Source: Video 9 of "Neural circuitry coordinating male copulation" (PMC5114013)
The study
The authors use genetic tools to label, silence, activate and image sets of doublesex (dsx)-expressing neurons in the abdominal ganglion (Abg, the rear end of the ventral nerve cord) of Drosophila, and ask what they do in male copulation.

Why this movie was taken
It tests for a functional link between genital sensory neurons and dsx/vGlut (glutamatergic) Abg neurons. A 1-3 day old male, ventral side up with the Abg exposed, expresses the calcium indicator GCaMP6m (brighter when calcium rises) in dsx/vGlut neurons. Upper panel: two-photon GCaMP6m signal in Abg neuropil (4.34 Hz). Lower panel: simultaneous infrared-sensitive camera view of the abdomen (4.07 Hz), lit by the 910 nm imaging laser. Both are false coloured. A 0.1 mm steel pin on a manual micromanipulator touches the genitalia; * marks touches, at 0:05 and 0:12 of playback. Touching abdominal segment A5 was the control in these experiments; the caption does not say whether it occurs here. Playback is 5x actual speed; no clock or scale bar is given.

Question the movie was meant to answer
Does calcium signal in dsx/vGlut Abg neuropil change when the pin touches the fly, and if so, where and when?

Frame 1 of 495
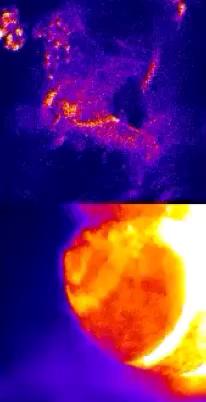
The dsx/vGlut neurons of the abdominal ganglion are at baseline, with no pin in contact with the abdomen. The male's abdomen, presumably with the genitalia at its free, rounded end, is seen alongside the ganglion.

These neurons are glutamatergic. In flies, glutamate is the excitatory transmitter at neuromuscular junctions, so the set is expected to include motor neurons that drive the genital muscles during copulation. Touch normally bends mechanosensory bristles on the genitalia; their sensory neurons, which in flies are typically cholinergic, send axons into the ganglion. If that input reaches dsx/vGlut neurons, directly or through interneurons, they should depolarise, calcium should enter through voltage-gated channels, and GCaMP6m should brighten. The pin will test that link.

GCaMP6m already outlines the anatomy: rounded profiles at the ganglion's margin are probably cell bodies, while the diffuse mesh, crossed by a brighter strand and compact foci, is neuropil with bundled or thicker neurites. This unevenness need not mean some branches are firing, because resting brightness also reflects indicator level and how much membrane lies in the optical plane. One frame cannot separate these, so it serves as the reference: a response would be a rise in neuropil timed to touch, distinguishable from tissue moving through the plane.

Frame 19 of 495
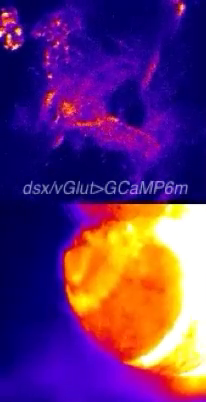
The dsx/vGlut neurons remain unstimulated and show no evoked response: no pin touches the abdomen, and no part of the neuropil brightens in a sustained way. The marginal cell bodies, the compact focus and the neurite strand all keep their arrangement, so this is a usable baseline for the coming touch.

The one slow trend is downward. Over about three seconds of real time an elongated profile beside the focus loses roughly a quarter of its signal and a distant process past the dark gap dims with it, while the strand fades by less than a tenth. The marginal cell bodies hold level, so bleaching of the indicator or dimmer illumination is unlikely to explain it. Calcium is probably settling in these two neurites as pumps and exchangers clear it after earlier activity, perhaps evoked by the onset of the scan, although a small drift in depth could contribute. Because resting signal is falling rather than climbing, a later abrupt rise could not be explained as a continuation of this trend.

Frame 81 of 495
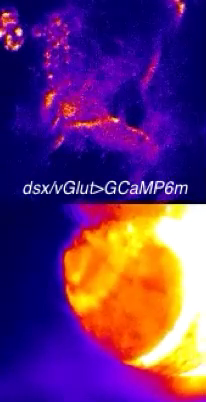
The dsx/vGlut neurons are still at rest as far as touch goes: no pin has reached the abdomen, which holds its posture, and the diffuse mesh below the strand stays level. A few neurites, however, are probably active on their own.

At about 10 s of real time the elongated profile beside the focus jumps by more than half within a scan or two. The distant process, well separated from it, jumps by about a third, and the compact focus by about a tenth. The elongated profile then loses half its gain in about two seconds. An abrupt start with a slower fall, shared by separate neurites while the mesh, the marginal cell bodies and the abdomen's outline do not change, is what a burst of spikes reported by GCaMP6m should look like. These processes may belong to one neuron or to coupled neurons. The strand brightens and fades several times too, but at other moments, so it probably follows a different source.

Small movements in depth could add to single changes but do not easily produce this shape in several places at once. A touch response must therefore exceed this spontaneous activity, spread through the diffuse mesh and follow contact.

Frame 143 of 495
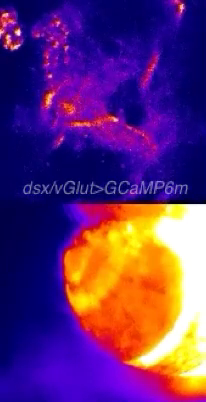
The dsx/vGlut neurons stay at rest with respect to touch, but some of them keep firing on their own: still no pin touches the abdomen, and the mesh below the strand remains level.

The elongated profile and the distant process brighten together twice more, at about 14 and 20 s of real time, by roughly a half and a sixth, each time within a scan or two. The compact focus joins both times. The elongated profile's gain halves in about three seconds. The strand has its own quicker pulses; one coincides with the second of these events, when it gains about a third, but not with the first. At least two groups of neurites therefore seem to be active, sometimes together. The marginal cell bodies and the abdomen's outline stay nearly unchanged through these events, which argues against tissue movement or a change in laser power as the main cause.

The pre-touch baseline is thus stable in the diffuse mesh but spontaneously active in a few neurites. The mesh, being steadier, is the better place to judge a response.

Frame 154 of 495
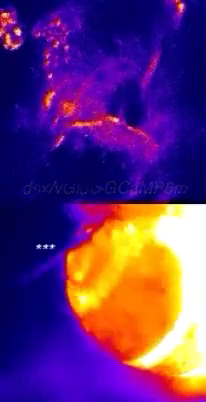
The male's genital sensory neurons are probably just starting to be driven: the pin comes in over roughly the last second of real time and reaches the abdomen's edge as the touch marker appears. The cuticle beside the contact is pushed or pulled into a new outline, enough deformation to bend bristles there. If the marked touch is on the genitalia, they lie at this edge, which refines my first guess about the rounded end.

The dsx/vGlut neurons show no broad calcium rise yet. The strand brightens by nearly a fifth at the very end, but the diffuse mesh is level, and the strand has pulsed like this every few seconds without touch, so this is probably another spontaneous event. The elongated profile is still fading from its last one.

This is not a negative result. Contact is at most a scan or two old, and GCaMP6m typically needs a few hundred milliseconds to brighten after spiking, so the next scans are the test.

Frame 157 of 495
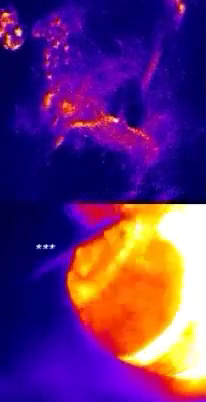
The genital sensory neurons are probably being driven harder, because the pin is now loading the body wall rather than just meeting it. Over roughly half a second of real time the cuticle along the contact is pressed inward and flattened against the shaft, while the rest of the abdomen largely keeps its shape. Local deformation like this should bend bristles under the pin and make their neurons fire, at least while the load is growing, assuming this edge carries the genitalia.

The dsx/vGlut neurons show the first signs of a reply. The diffuse mesh around the compact focus, the band below the strand and the far neuropil all gain together, by roughly 5 to 10 per cent, while the strand adds little to the pulse it had already begun. The step is small, but it is shared across the mesh and larger than the mesh's own fluctuations before touch. That differs from the earlier spontaneous transients, which were confined to a few neurites. The delay suits GCaMP6m's rise. The next scans should show whether it grows.

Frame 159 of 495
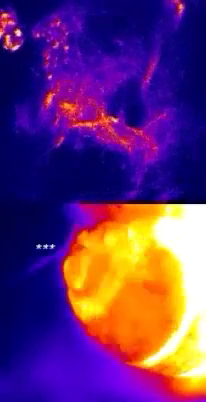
The dsx/vGlut neurons now appear to answer the touch. Within about a second of contact, fine neurites that were lost in the mesh light up: branches running from the strand through the neuropil beyond it, a process past the far end of its continuation, and mesh around the widening compact focus. The hint in the last note has grown and spread, as expected if genital mechanosensory input, direct or relayed, depolarises these arbors and opens calcium channels.

The gain is selective. The strand is no brighter, and the marginal cell bodies and the distant process hardly change, so calcium is probably rising first in branches near synaptic input. A depth shift could also reveal new neurites, but the steady neighbours and the timing favour activity.

The abdomen moves just after this rise begins: the flattened cuticle bulges outward and the tip shifts. That could be muscle contraction driven by motor neurons, or simply the pin slipping and the cuticle recoiling; the order alone cannot decide.

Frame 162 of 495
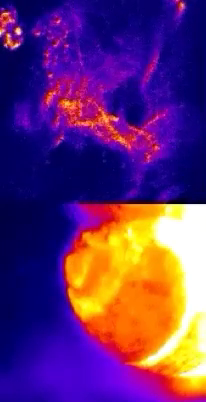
The dsx/vGlut neurons' touch response is now clear and still building as the pin leaves. Over roughly half a second of real time, calcium rises along the branch running on from the strand, in the mesh between strand and focus, in fine neurites reaching past the focus, and in processes beyond the dark gap. This exceeds the baseline fluctuations, and neighbouring structures hold their place and brightness, so a depth shift is now a poor explanation.

The pin disappears from the abdomen's edge during this rise. GCaMP6m's lag could carry the signal past contact, and continued synaptic drive, or a burst of sensory firing as bent bristles spring back, could add to it.

The marginal cell bodies remain nearly unchanged, so the visible calcium rise is largely confined to neurites. The abdomen shows no strong contraction, and the pin's departure makes passive recoil the likelier cause of the earlier bulge.

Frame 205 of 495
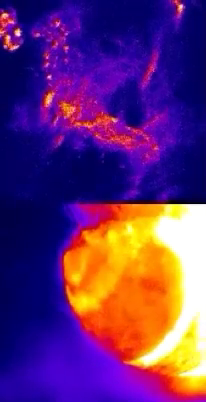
The dsx/vGlut neurons carry the touch response to its peak after the pin has gone, then let it decay. Over the first second or so of real time calcium climbs further in the compact focus, along the paired neurites joining it to the far neuropil, and in the oblique branch past the dark gap; the band below the strand reaches nearly twice its resting signal. The mesh above the focus fades first, while these thicker neurites stay bright longer; by the end, roughly seven seconds on, the oblique branch is faint and about two-thirds of the band's gain is lost.

This rise and fall, with no pin during most of the rise and all of the decay, fits a stimulus-locked transient. The band loses half its gain in about three seconds, much as the elongated profile did after its spontaneous transients, so indicator kinetics and ordinary calcium clearance may explain most of the decay without prolonged firing.

The marginal cell bodies barely follow. Just before the end the elongated profile, the distant process and the focus jump together, as they did before touch. The rest keeps falling, so this is probably another spontaneous event and not a late part of the response. The abdomen shows only a slight change of outline, so no strong motor output is evident.

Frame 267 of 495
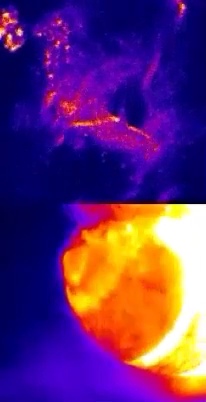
The dsx/vGlut neurons finish returning to rest, with no pin on the abdomen. Over about ten seconds of real time the remaining third of the gain in the band below the strand fades steadily back into diffuse mesh, mostly in the first half, and the compact focus dims more gradually. Less than a tenth of the band's peak gain is left at the end. This is the slow end of one continuous decay, so it need not mean that the neurons are still firing; slow calcium clearance or slight drift in depth could leave such a tail.

The strand and its continuation beside the dark gap end crisp and bright, as they often were before touch, and the strand pulses two or three times on the way. Its activity is therefore not tied to the stimulus, and the recruited band is the better readout. The elongated profile and distant process decay smoothly from their last shared transient, the profile halving in under three seconds.

The marginal cell bodies and abdomen barely change. The neuropil is close to its pre-touch state, a fair baseline for the second touch.

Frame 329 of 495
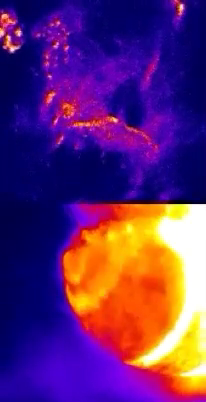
The dsx/vGlut neurons stay at rest with respect to touch for about ten seconds of real time. No pin touches the abdomen, and no calcium rise spreads through the neuropil. The mesh below the strand, where touch had recruited a branch, stays level, so the first response has not restarted on its own. That strengthens its link to contact.

What varies is again spontaneous and local. At about 48 s the elongated profile and the distant process each jump by more than half within about a second, the compact focus brightens with them, and the profile then decays over several seconds. The strand pulses separately three times. Neither the mesh below the strand, the marginal cell bodies nor the abdomen's outline changes at the shared event, so bursts of firing in a few neurites explain it better than movement in depth. Because this event needs no touch, the similar one several seconds after the first contact was probably not part of that response.

The abdomen holds its posture, with no visible sign of motor output. The system is ready for the second touch.

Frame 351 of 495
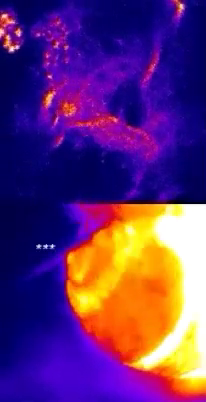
The male's genital sensory neurons are probably being driven again: over the last two seconds or so of real time the pin approaches the same end of the abdomen as before, and as the touch marker appears the cuticle at the contact is pushed inward and its corner sharpens. Bristles there should bend, assuming this end carries the genitalia.

The dsx/vGlut neurons show no clear touch response yet. About a second before the marker the elongated profile, the distant process and the compact focus jump together, the profile by some 70 per cent. This happens while the pin is still approaching and before the cuticle deforms, and the same set has done it repeatedly with no pin near, so it is most likely another spontaneous event. The strand fades slowly from its last pulse.

The mesh below the strand is not above its baseline fluctuations. Given GCaMP6m's lag, the next second is the test: the branch recruited by the first touch should light up again.

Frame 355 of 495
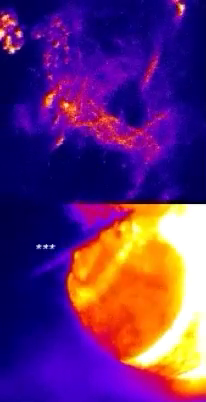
The dsx/vGlut neurons answer the second touch: calcium rises through much of the same neuropil the first touch recruited. It begins within about half a second of contact. The band below the strand, the mesh above the focus and the region of the oblique branch start to gain almost together, and by the end of about two-thirds of a second the oblique branch stands out past the dark gap. The marginal cell bodies, elongated profile and distant process show no matching gain; the profile is already decaying from its spontaneous transient.

The cuticle is pushed further in at the start and then held there by the pin, so genital bristles are probably kept bent. Because calcium climbs during contact, sensory firing on release is not needed to start the response.

The strand loses its crisp outline mainly because the mesh around it brightens, though a small displacement of the ganglion may contribute. Repetition in the same branches favours touch-evoked synaptic drive, direct or relayed. The abdomen shows no clear contraction beyond the pin's indentation.

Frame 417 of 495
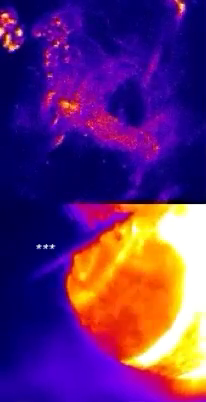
The dsx/vGlut neurons carry the second response to a peak and then let it fade, even though the pin never leaves. Over the first two seconds or so of real time, calcium climbs in the band between focus and far neuropil, in fine neurites above the focus and in the oblique branch, reaching perhaps 60 per cent of the first response. It then falls for about eight seconds, faster at first, until less than a fifth of the band's gain is left; the focus stays bright longest.

The band loses half its gain in about three seconds, as quickly as after the first touch, when the pin had gone. Holding the indentation therefore adds little, and the circuit reports the onset of touch more than its duration. Fly bristle neurons typically adapt to held deflection, so their firing probably wanes; synaptic depression or inhibition could add to this.

The elongated profile and distant process only decay, and neither they nor the strand has a fresh transient in these ten seconds. That may be chance, inhibition by the touch, or slight displacement by the pin. Doublesex GABA interneurons that inhibit these neurons are known [PMC5110242]. The marginal cell bodies stay nearly steady. The abdomen holds its indented posture, with no evident contraction.

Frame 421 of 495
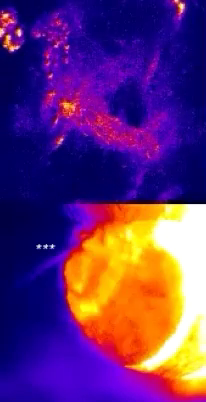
The male's abdominal wall springs back from the held indentation, about twelve seconds after the second touch began. Over roughly two-thirds of a second of real time, the cuticle along the pin first draws out into a sharper corner. It then rounds outward abruptly as the pin shifts away, with the shaft still lying against its edge. Being dragged and then unloaded fits passive elastic recoil better than muscle contraction, since the dsx/vGlut neurons show no broad calcium rise before it.

The sudden movement could excite genital bristle neurons again, because in flies mechanosensory neurons typically respond best to changing force, and adaptation during the hold may have partly reset.

The dsx/vGlut neurons show no clear fresh response yet. The band between focus and far neuropil and the oblique branch stay level. The compact focus gains about a tenth as the wall is dragged and released, but it has varied by as much without touch. The recoil is too recent for GCaMP6m to exclude a release response, so the next second is the test.

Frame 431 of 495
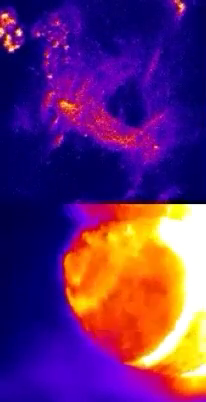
The dsx/vGlut neurons probably give a small release response now that the pin has left the abdomen, much weaker than the replies to contact. Within about half a second of the pin's departure, the band between focus and far neuropil, the mesh above the focus and the oblique branch past the dark gap all gain together, by up to about a tenth. Over the next second the oblique branch sharpens and fine neurites above the focus reappear. The gain has the same footprint as the touch responses and about a sixth of the second one's height, yet it is larger than any similar one-second rise seen in that footprint without contact. The lag suits GCaMP6m, so a brief sensory burst as bent bristles spring back could explain it.

Unloading may also have shifted the ganglion slightly in depth, and that could add to the change. However, the elongated profile and the strand stay flat while the touch-responsive branches rise, which favours activity. A fade over the next seconds would support it further.

The marginal cell bodies stay nearly steady. The abdomen settles only slightly after the pin leaves, with no evident contraction, which supports passive recoil.

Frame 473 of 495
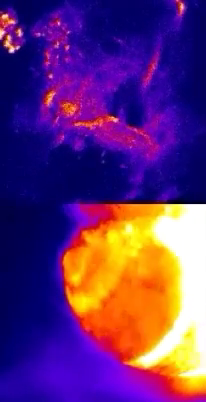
The dsx/vGlut neurons return to rest over about seven seconds of real time, with no pin on the abdomen. The band between focus and far neuropil and the oblique branch fade over the first three to four seconds, close to their level before the second touch. A rise on release followed by this fade fits the small release response, with what remained from the second touch draining beneath it.

Then spontaneous activity resumes in the other neurites. The strand and its continuation brighten in steps over one to two seconds; within that time the elongated profile and the distant process each jump by about half, and the focus brightens with them. The mesh does not rise, the marginal cell bodies hardly change and neighbouring structures keep their places. The profile, distant process and focus fired together in this way repeatedly before, so a burst of firing is the likeliest cause. The ganglion settling back in depth after the touch is possible but less likely, because the jump comes about six seconds after the pin left. These neurites had gone without such a transient for about 20 s, spanning the second touch, their longest silence so far, which may be chance or inhibition. The abdomen shows no clear contraction.

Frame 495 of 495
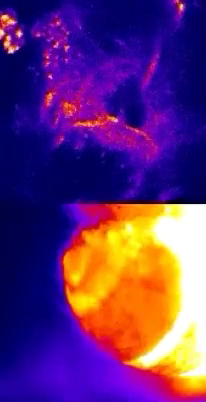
The dsx/vGlut neurons end the movie at rest with respect to touch. Over the last three to four seconds of real time no pin touches the abdomen, and no calcium rise spreads through the neuropil. The compact focus and the elongated profile decay from their last shared transient, the mesh weakens very slightly, and the strand pulses once more on its own, so spontaneous activity has resumed in the neurites that were quiet around the second touch.

Across the movie, both marked touches were followed within about a second by calcium rising in the same neuropil around the focus, strand and oblique branch, while the marginal cell bodies stayed nearly level. That supports excitation by touch, direct or relayed. The second response faded during held contact and a small rise followed release, which favours a signal of change in contact. The elongated profile, distant process and strand were active without touch, and no onset of theirs consistently followed it. Both contacts were at the same end of the abdomen, so this movie alone cannot show that genital touch is special, and no clear muscle output followed either one.

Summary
The dsx/vGlut neurons of the abdominal ganglion probably receive genital mechanosensory input and drive genital muscles: the study's authors proposed that they are motor neurons contacted by genital bristle sensory neurons and inhibited by doublesex GABA interneurons [PMC5110242]. Times are approximate real seconds, from frame number and 5x playback. Without touch the diffuse neuropil is steady, but a few neurites are spontaneously active: an elongated profile, a distant process and the compact focus jump together at about 10, 14, 20, 33, 48, 57 and 77 s, and the strand pulses separately. The pin touches at 25.5 s (frame 154) for just over a second. Within half a second to a second calcium rises around the focus, in the band below the strand and in the oblique branch; it peaks near 28 s, after the pin has left, halves in about three seconds and is nearly gone by 44 s. The second touch (58 s, frame 350) recruits the same neuropil, peaks near 61 s and fades while the pin still presses. The pin leaves at 70.5 s, a small release response probably follows, and the touch-responsive band is near rest by 75 s. Marginal cell bodies barely change, and no clear abdominal contraction follows.

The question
Largely yes for touch, not for genital specificity. Calcium in dsx/vGlut neuropil rises after both marked contacts, within about a second and in the same region, between the compact focus, strand and oblique branch (frames 154–170 and 350–367). Each response peaks and fades (frames 170–267 and 367–417). Untouched intervals have spontaneous transients, but none spreads through this region (frames 1–143 and 267–340). The second response reaches perhaps 60 per cent of the first, an approximate figure because the signal is false coloured and slight displacement is possible. The movie does not show that the response is specific to genitalia, because both contacts are at the same end and no A5 touch is identifiable. It also cannot separate direct from relayed input.

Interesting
1. The second response halves in about three seconds during held indentation, as fast as the first did with the pin gone, and a rise of about a sixth of its height follows release. The circuit may report changes in contact, through sensory adaptation or central inhibition; in a companion movie dsx/Gad1 neurons also respond to genital touch. I am fairly sure of the fade and moderately sure of the release response, which occurs once. Controlled force steps while imaging sensory axons and dsx/vGlut neurites, with a depth-reference fluorophore, would test both.

2. Separate neurites fire together without touch, with abrupt rises and a decay of two to three seconds, and have no such transient for about 20 s spanning the second touch. They may belong to one neuron or a coupled set, and touch may suppress them. I am fairly sure the events are activity, because mesh, cell bodies and abdomen do not change with them, and unsure of the suppression. Many touches at random times, with dsx/Gad1 neurons silenced, would test it.

3. Touch-responsive neurites brighten while the visible cell bodies stay nearly level. Calcium may be compartmentalised near synapses, or these cell bodies may belong to unresponsive neurons. I am fairly sure of the contrast, not of its cause. Volumetric imaging with sparse labelling could match cell bodies to neurites.

